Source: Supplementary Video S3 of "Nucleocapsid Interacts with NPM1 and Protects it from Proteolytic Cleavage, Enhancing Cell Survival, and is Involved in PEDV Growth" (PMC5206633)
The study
The authors examine how the PEDV nucleocapsid (N) protein relates to host nucleolar proteins, including NPM1 (nucleophosmin), in cultured cells, and whether this matters for virus growth and cell survival.

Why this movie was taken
NPM1 is known to shuttle between nucleus and cytoplasm, so the authors filmed both proteins in living cells. Human HEK293T cells were co-transfected with AcGFP-N (green) and DsRed-NPM1 (red, used as the nucleolus marker); overlap looks yellow. No virus is present. Single merged panel, confocal microscope, 60x oil objective, 500 ms exposures; no scale bar. The printed clock (h:min:s) runs from about 0:10 to 69:10. The methods give 5 min intervals from 12 to 72 h after transfection, but the clock and number of distinct frames suggest about 10 min per new image, with repeated frames; how clock zero relates to transfection is unclear.

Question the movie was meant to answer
Where are N and NPM1 in the cells over time, and does the location of N change relative to the NPM1-marked nucleolus?

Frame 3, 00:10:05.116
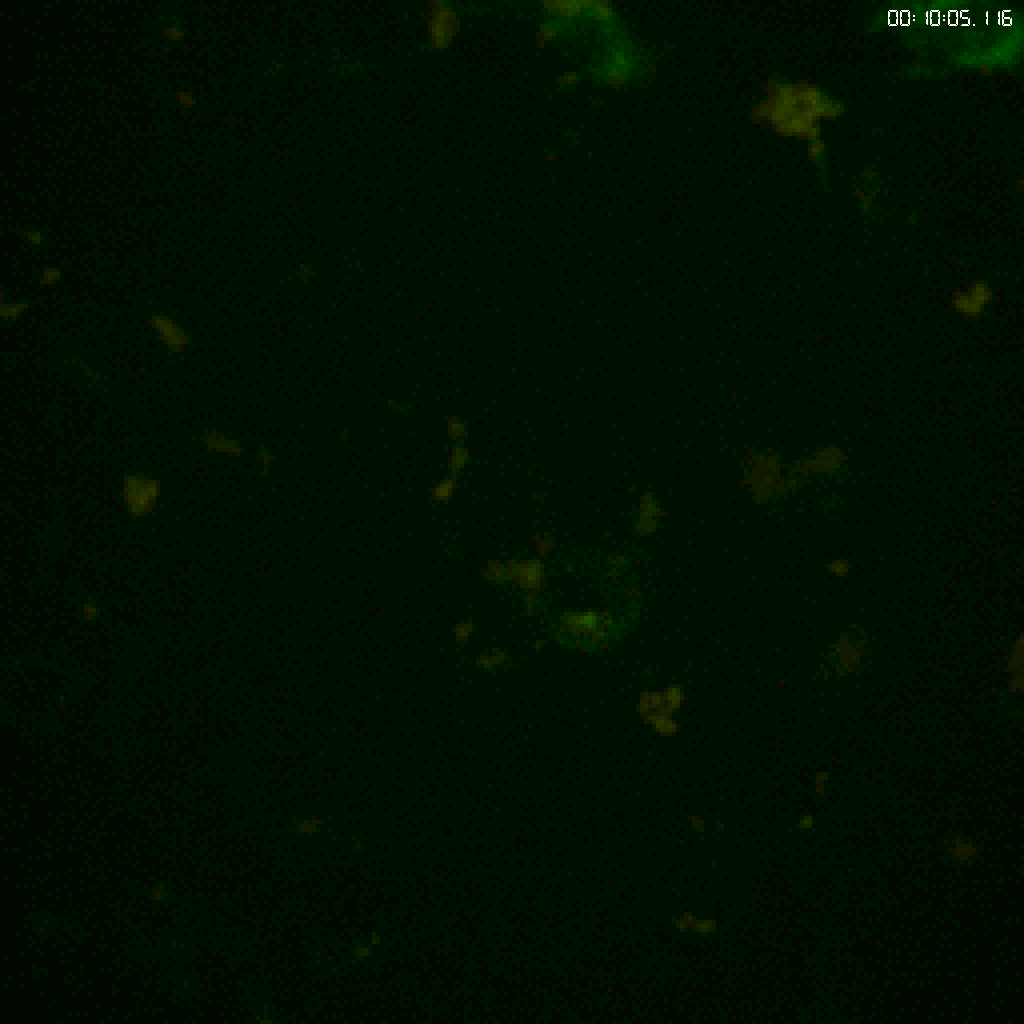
The human HEK293T cells here carry two plasmids and make their own fluorescent PEDV N and NPM1. NPM1 is an abundant, oligomer-forming protein that concentrates in the outer, granular part of the nucleolus, where ribosomal subunits are assembled, and it shuttles to the cytoplasm and back. N is the coronavirus's RNA-packaging protein. It works mainly in the cytoplasm, but AcGFP-tagged PEDV N is known to reach nucleoli as well in a share of transfected Vero cells (PMC3970149). With no virus present, the movie asks where N goes by itself, and whether it joins or leaves the NPM1-marked nucleolus.

Most cells have probably made little of either protein yet, since transcription, translation and fluorophore maturation take hours, DsRed maturing especially slowly. Only a few show N: two stronger patches at the edge of the field, and a faint central cell where N seems to surround a darker interior, suggesting cytoplasmic N around a nucleus. No rounded NPM1 body inside a recognisable nucleus is visible. The scattered, irregular specks show in both channels and have no nucleolar shape, so they are more likely autofluorescent granules, debris or transfection aggregates than N meeting NPM1. Unlabelled cells are invisible, so the specks cannot be placed inside or outside them. Colocalisation cannot be judged yet; this is essentially a baseline before strong expression.

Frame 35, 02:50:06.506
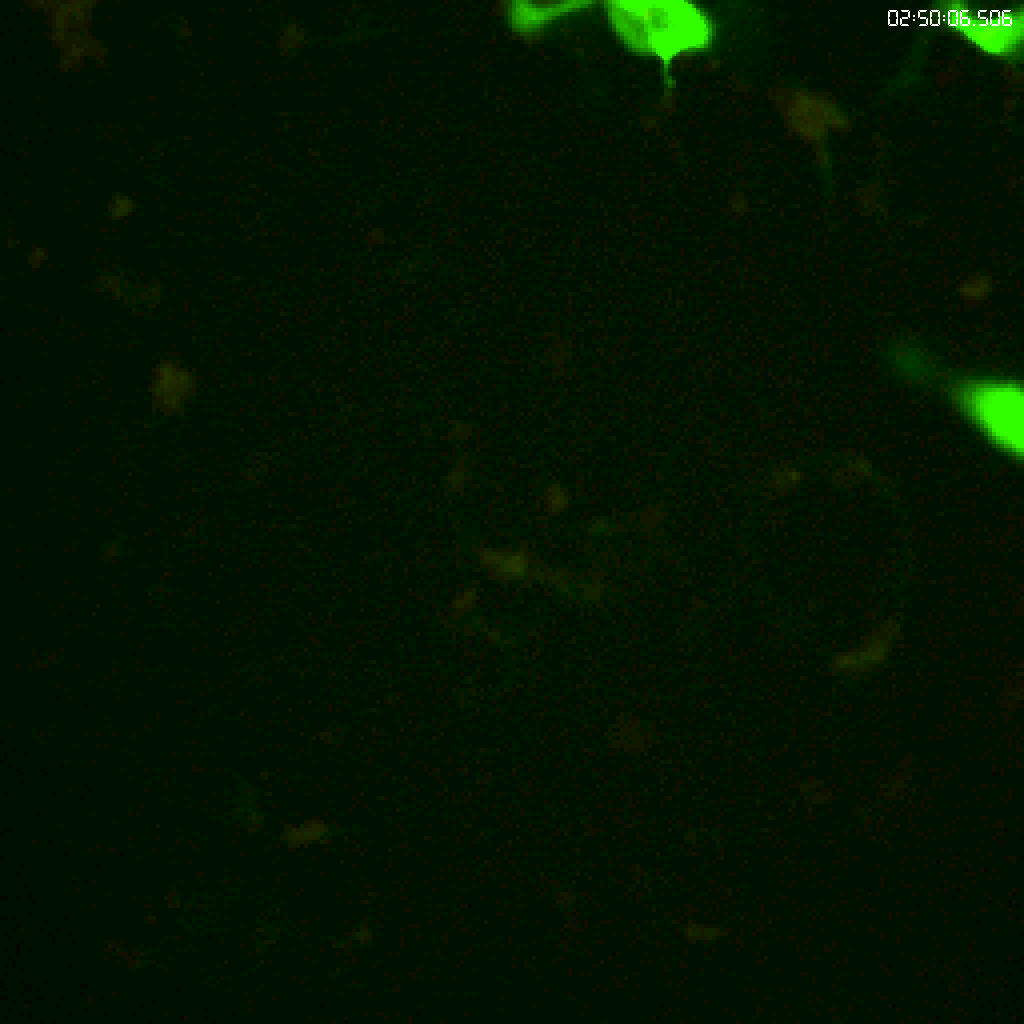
The transfected cells are building up N quickly. The cells at the upper edge brighten steadily until the signal is near saturation, and a third N-rich cell appears at the side from about 1:30, extending a process inward. Ongoing expression is the simplest explanation, though migration into view or into focus may add to it. N fills the cell bodies and thin processes, as expected for abundant cytoplasmic protein. The uppermost cell has small, less bright patches inside, possibly nuclear features, with only a trace of NPM1 signal. Elsewhere the N-rich cells show no NPM1 signal that N itself would not produce in the merge, so there is no evidence yet of N meeting NPM1 in nucleoli.

Between 1:00 and 1:30 a weakly fluorescent cell becomes visible as a thin ring with specks at its margin, then persists. It may have rounded up or swollen, perhaps from mitosis or stress. Some of the specks therefore lie in or on dim cells. The faint central cell loses its clear outline, perhaps by changing shape or leaving focus.

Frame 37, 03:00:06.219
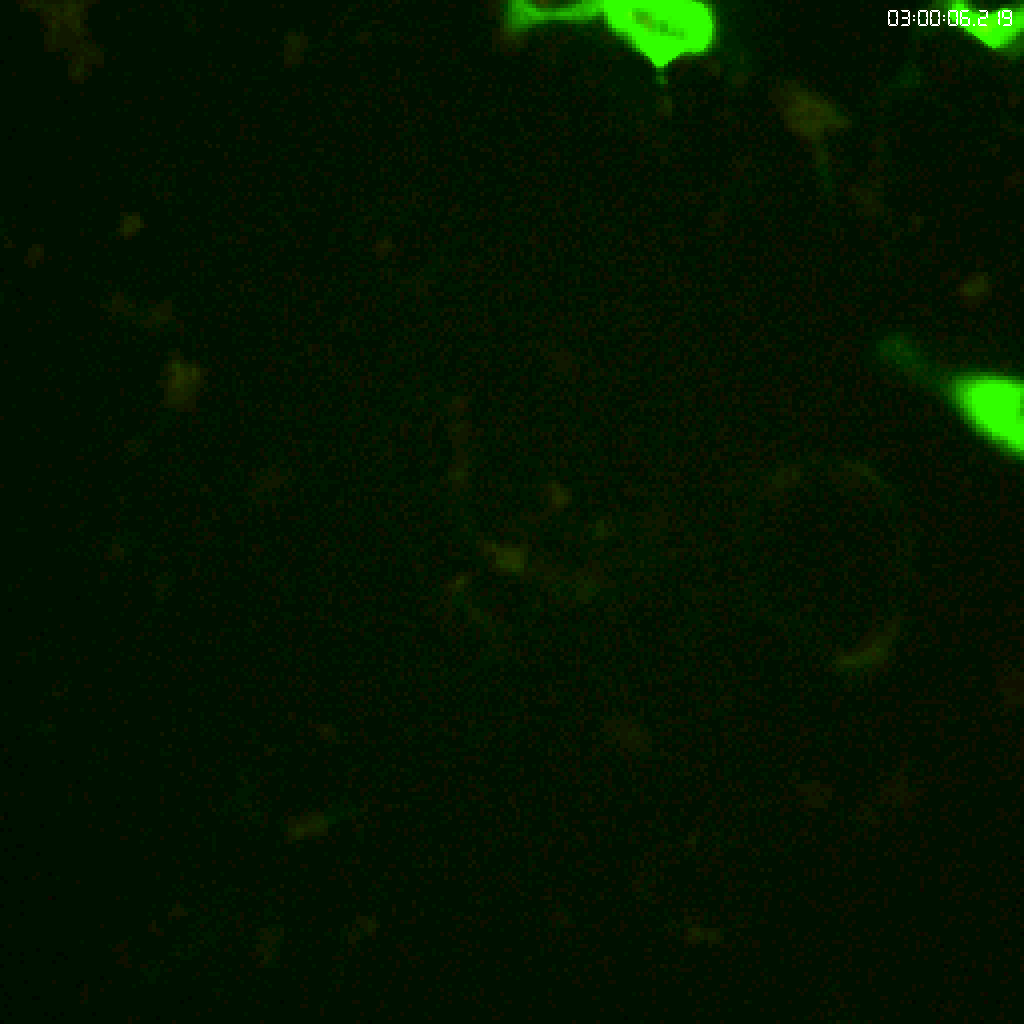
The N-expressing cells mainly change shape over these ten minutes, with no clear sign that N moves between compartments. The cell at the upper edge becomes broader and more angular, and its side process now arches over a dim reddish patch. The cell at the side edges slightly into view, its body and blunt process shifting together while nearby specks stay put. This fits ordinary motility or spreading of adherent cells, probably by actin remodelling, and suggests migration contributes to its growing visible area.

Inside the upper cell, the earlier separate dim spots now appear as one elongated, N-poor patch with a slight reddish tinge. It could be part of a nucleus that excludes N, a vacuole, or a nucleolus where NPM1 exceeds N. With the surrounding N saturated and the cell cut off by the field edge, these cannot be separated. The weakly fluorescent ring persists largely unchanged, making a brief mitotic rounding less likely.

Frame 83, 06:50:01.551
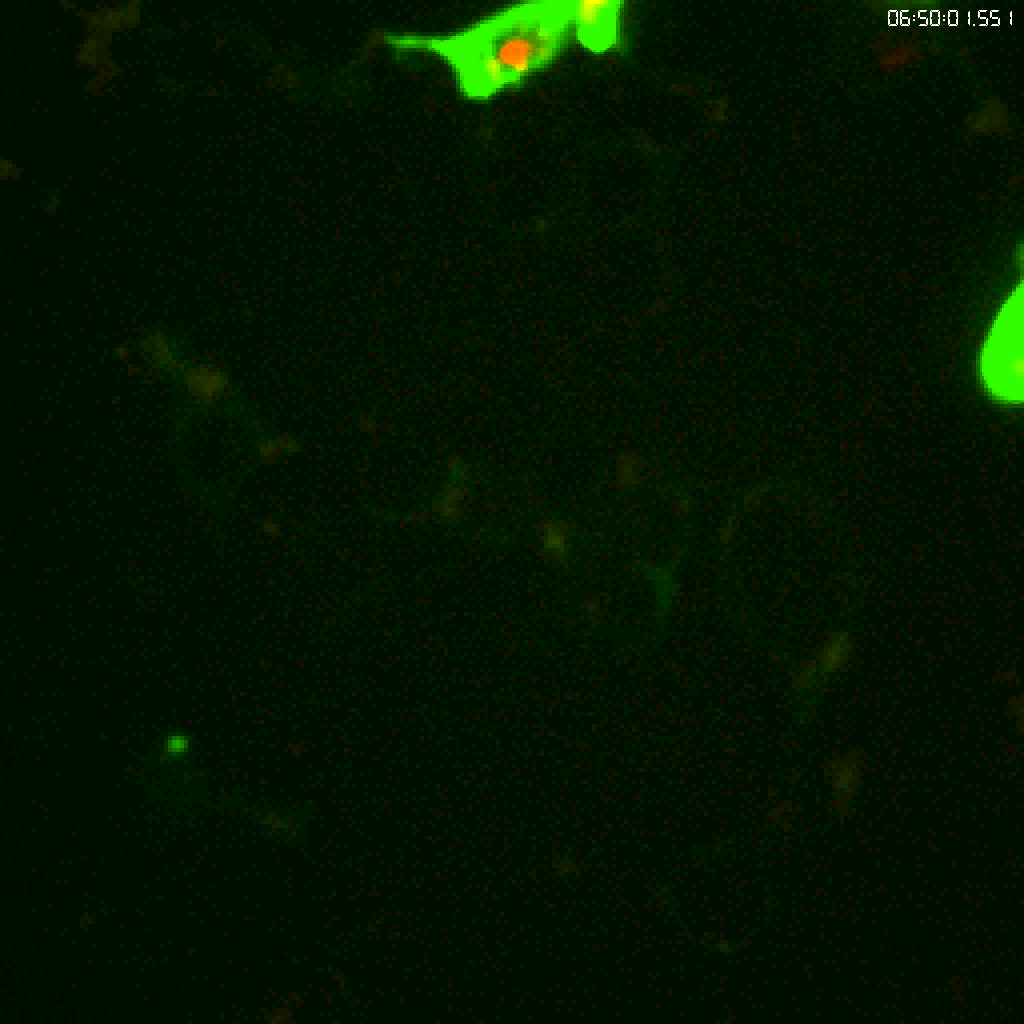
NPM1 has now built up enough to mark nucleoli, hours after N became bright, consistent with slow DsRed maturation. At the upper edge, NPM1 forms a discrete body inside an N-poor nucleus, while N fills the surrounding cytoplasm. It first shows clearly around 4:40, with a brighter and a dimmer body by 5:00; the two touch and look like one larger body from about 6:10. Fusion of these liquid-like nucleoli or a focal shift could explain that. N signal over the NPM1 body is about the same as, or slightly below, that of the surrounding nucleoplasm, so N is not enriched in this nucleolus. The dim patch I placed beneath a process was probably this second cell's nucleus, rimmed by N.

The neighbouring cell and the side cell show spots bright in both channels, suggesting overlap, but saturated N signal prevents judging enrichment. The side cell's N-poor oval, seen at 3:40, becomes obscured as the spot brightens; it later retracts its process and moves largely out of view. A compact N-positive dot without evident NPM1 appears in or beside a dim cell by 5:40, perhaps an aggregate.

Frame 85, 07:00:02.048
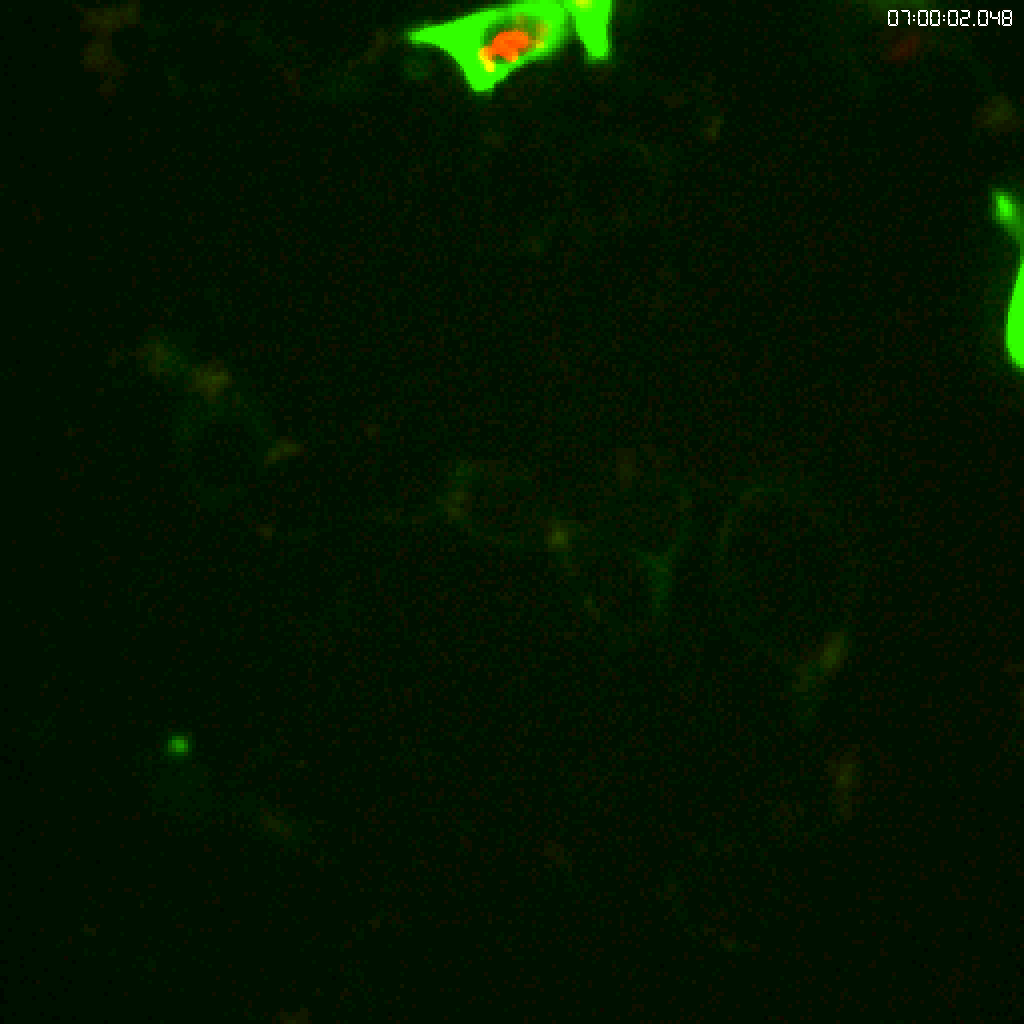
In the N-rich cell at the upper edge, NPM1 stays in the nucleolus and most N stays in the cytoplasm. The NPM1 body now looks lobed and elongated, and more of the N-poor nucleus shows around it. A nuclear turn or small focal shift is more likely than nucleolar remodelling in ten minutes. N signal over the body remains somewhat lower than in the nucleoplasm beside it, which argues against N enrichment there; the stronger overlap at its margin could be N from cytoplasm above or below.

This cell has pulled in its thin process, leaving a short, blunt corner. The side cell's body retreats further, taking its spot of overlapping signal out of view, while a knob-tipped process comes into view, consistent with protrusion and retraction during crawling.

A small NPM1-positive patch in a dim region near the upper corner persists and may be a nucleolus in an N-poor cell. Dim outlines now place many of the irregular specks at cell borders.

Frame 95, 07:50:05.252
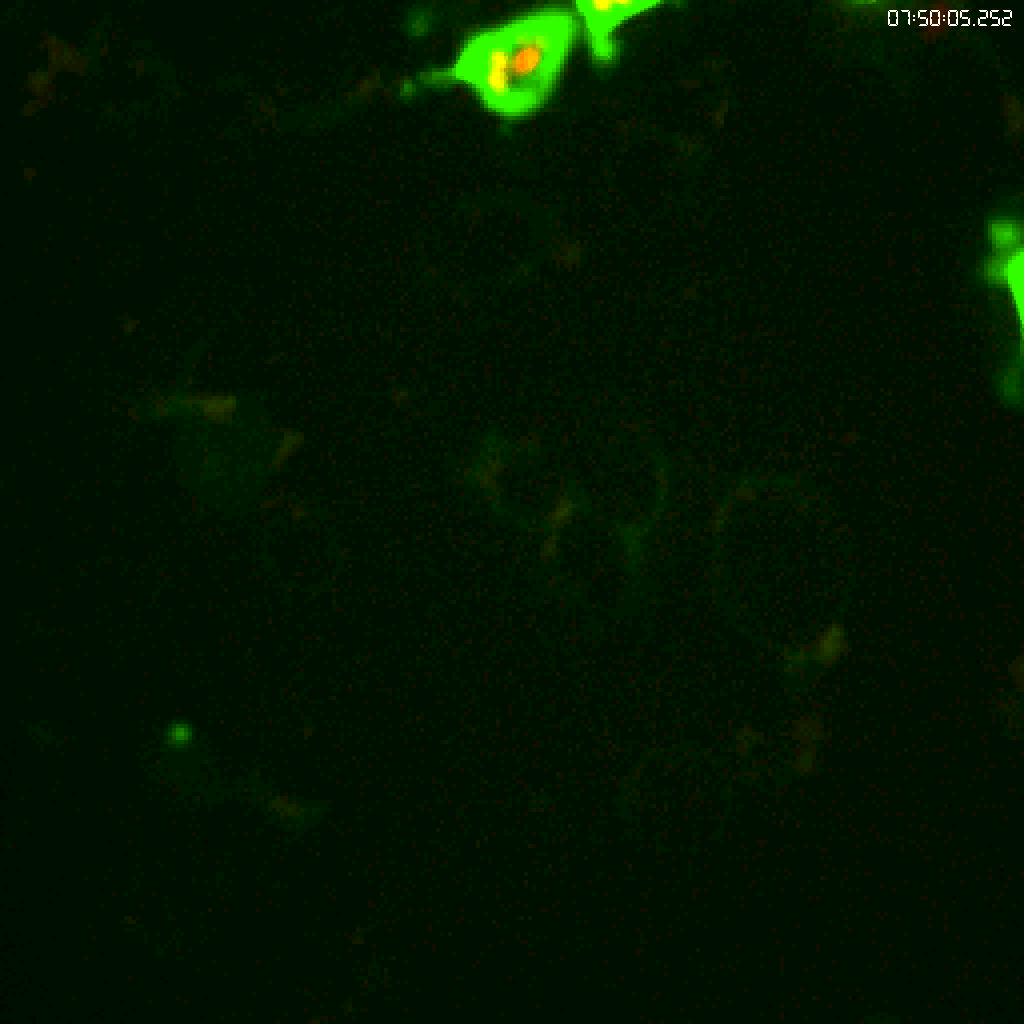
The N-rich cell at the upper edge is drawing in and rounding, probably because its actomyosin cortex contracts and adhesion weakens. Its body becomes compact by 7:50, with a thin, beaded process left behind. NPM1 stays nucleolar but now appears as two bodies, which weakens my earlier suggestion of fusion: they may be separate nucleoli, or lobes of one, turning through the focal plane. One is yellower than the other, and the N-poor nuclear zone is harder to see. N could be entering, but cytoplasm stacked above the nucleus in a thicker cell would look the same.

The side cell withdraws almost completely by 7:40, then returns with rounded lobes. That speed suggests blebbing, which can accompany motility or stress and does not establish death.

A dim cell with a dark, probably nuclear, centre becomes an evenly filled disc by 7:40. Nuclear envelope breakdown at mitosis, loss of the nuclear barrier under stress, or a focal shift into cytoplasm could explain it; no chromosome marker distinguishes them.

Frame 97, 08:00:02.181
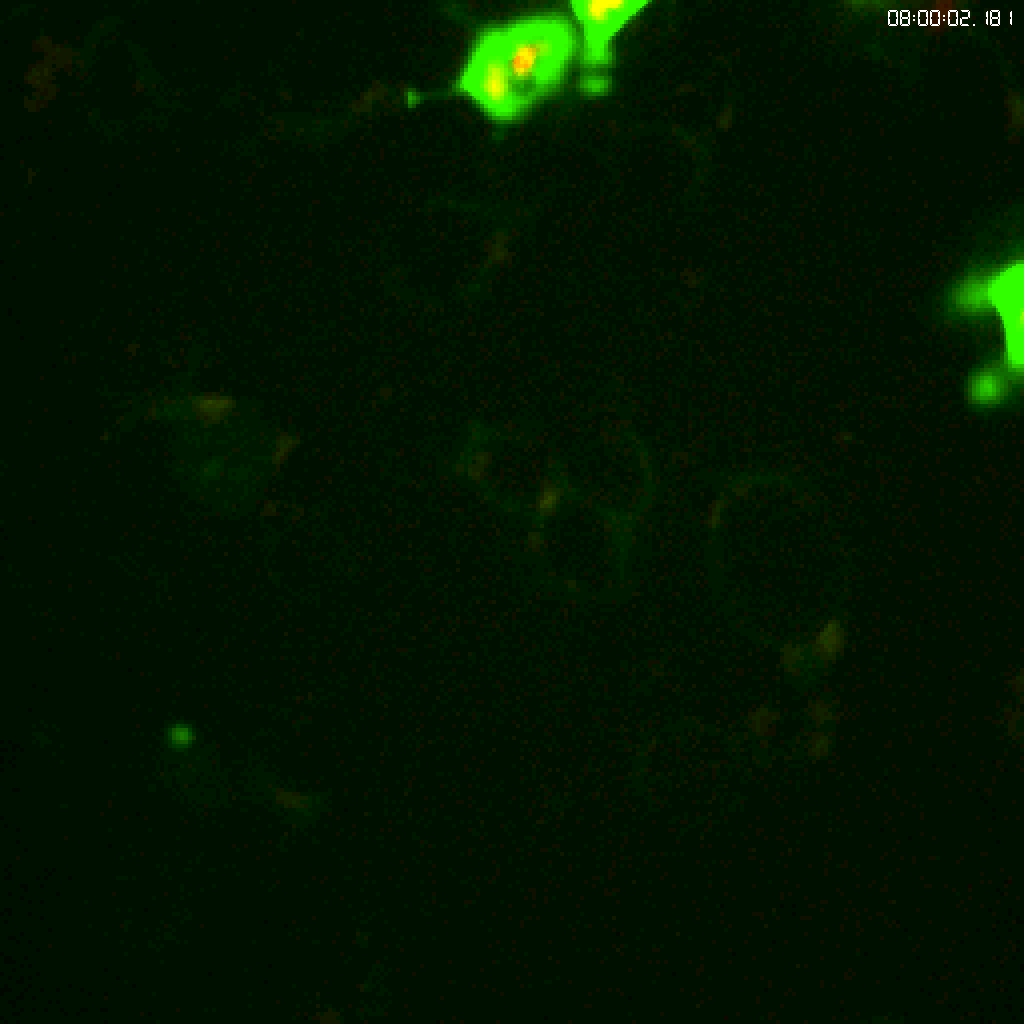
The N-rich cell at the upper edge still holds NPM1 in two nucleolar bodies and most of its N in the cytoplasm. A darker, N-poor patch is visible again beside the NPM1 bodies. This weakens the idea that N was flooding the nucleus at 7:50; cytoplasm above or below the nucleus, or a changed focal plane, explains the earlier loss of contrast better. The orange body remains NPM1-dominated, while the yellower one still cannot show whether N is enriched.

The cell's process has thinned to a thread, but its tip stays in place, so it is probably a retraction fibre held by a remaining adhesion. Its neighbour now has a rounded, N-filled knob joined by a narrow neck. The side cell's lobes also change: the upper ones become one blunt protrusion, and the lower one brightens into a round knob. Pressure-driven blebbing fits, though crawling is not excluded.

The dim disc stays filled but becomes patchier, leaving its cause unresolved.

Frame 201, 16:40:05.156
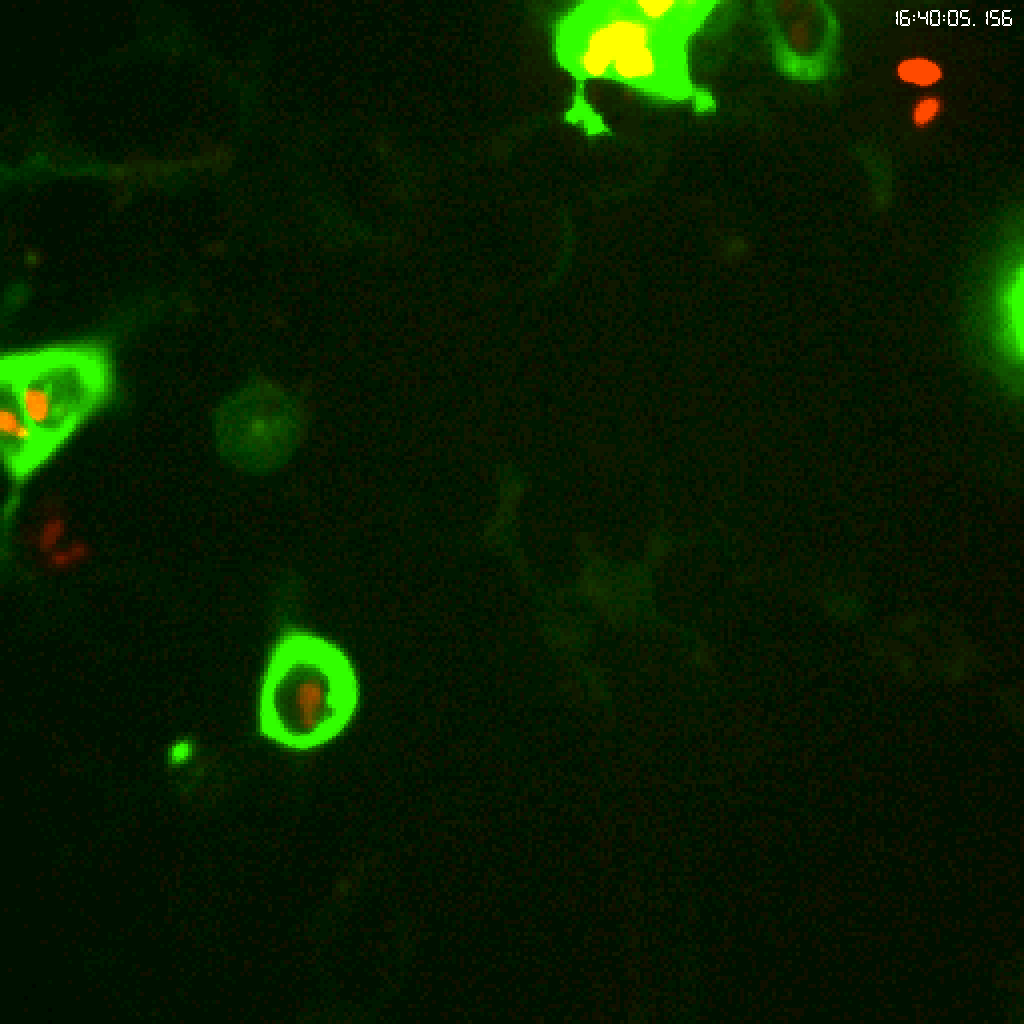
More cells now switch on both plasmids, and they give a cleaner view of where each protein goes. Below the dim disc, a cell shows N as a faint cytoplasmic ring by 12:20 that then thickens and saturates. NPM1 is faint inside its N-poor nucleus by 15:20 and a distinct nucleolar body by 16:40, when N signal over that body is about the same as in the nucleoplasm around it. The cell entering beside the disc has the same arrangement, with NPM1 bodies in an N-poor nucleus. Bulk N therefore stays cytoplasmic in these cells, and NPM1 does not visibly pull it in. Clustered NPM1 bodies without detectable N, probably nucleoli of other cells, show that NPM1 needs no fluorescent N to assemble there.

The dim disc differs. Two N-positive spots without visible NPM1 appear by 8:30, brighten until 12:00–13:00, then fade by 16:40 into a rounded, diffusely labelled cell. They may be nucleoli containing N alongside unlabelled endogenous NPM1, or aggregates; mitosis or stress could disperse them. Their persistence for hours argues against mitosis at 7:40.

In the upper cell both signals are saturated, so overlap proves nothing. The first side cell re-extended for hours before retreating, so its blebbing was not terminal.

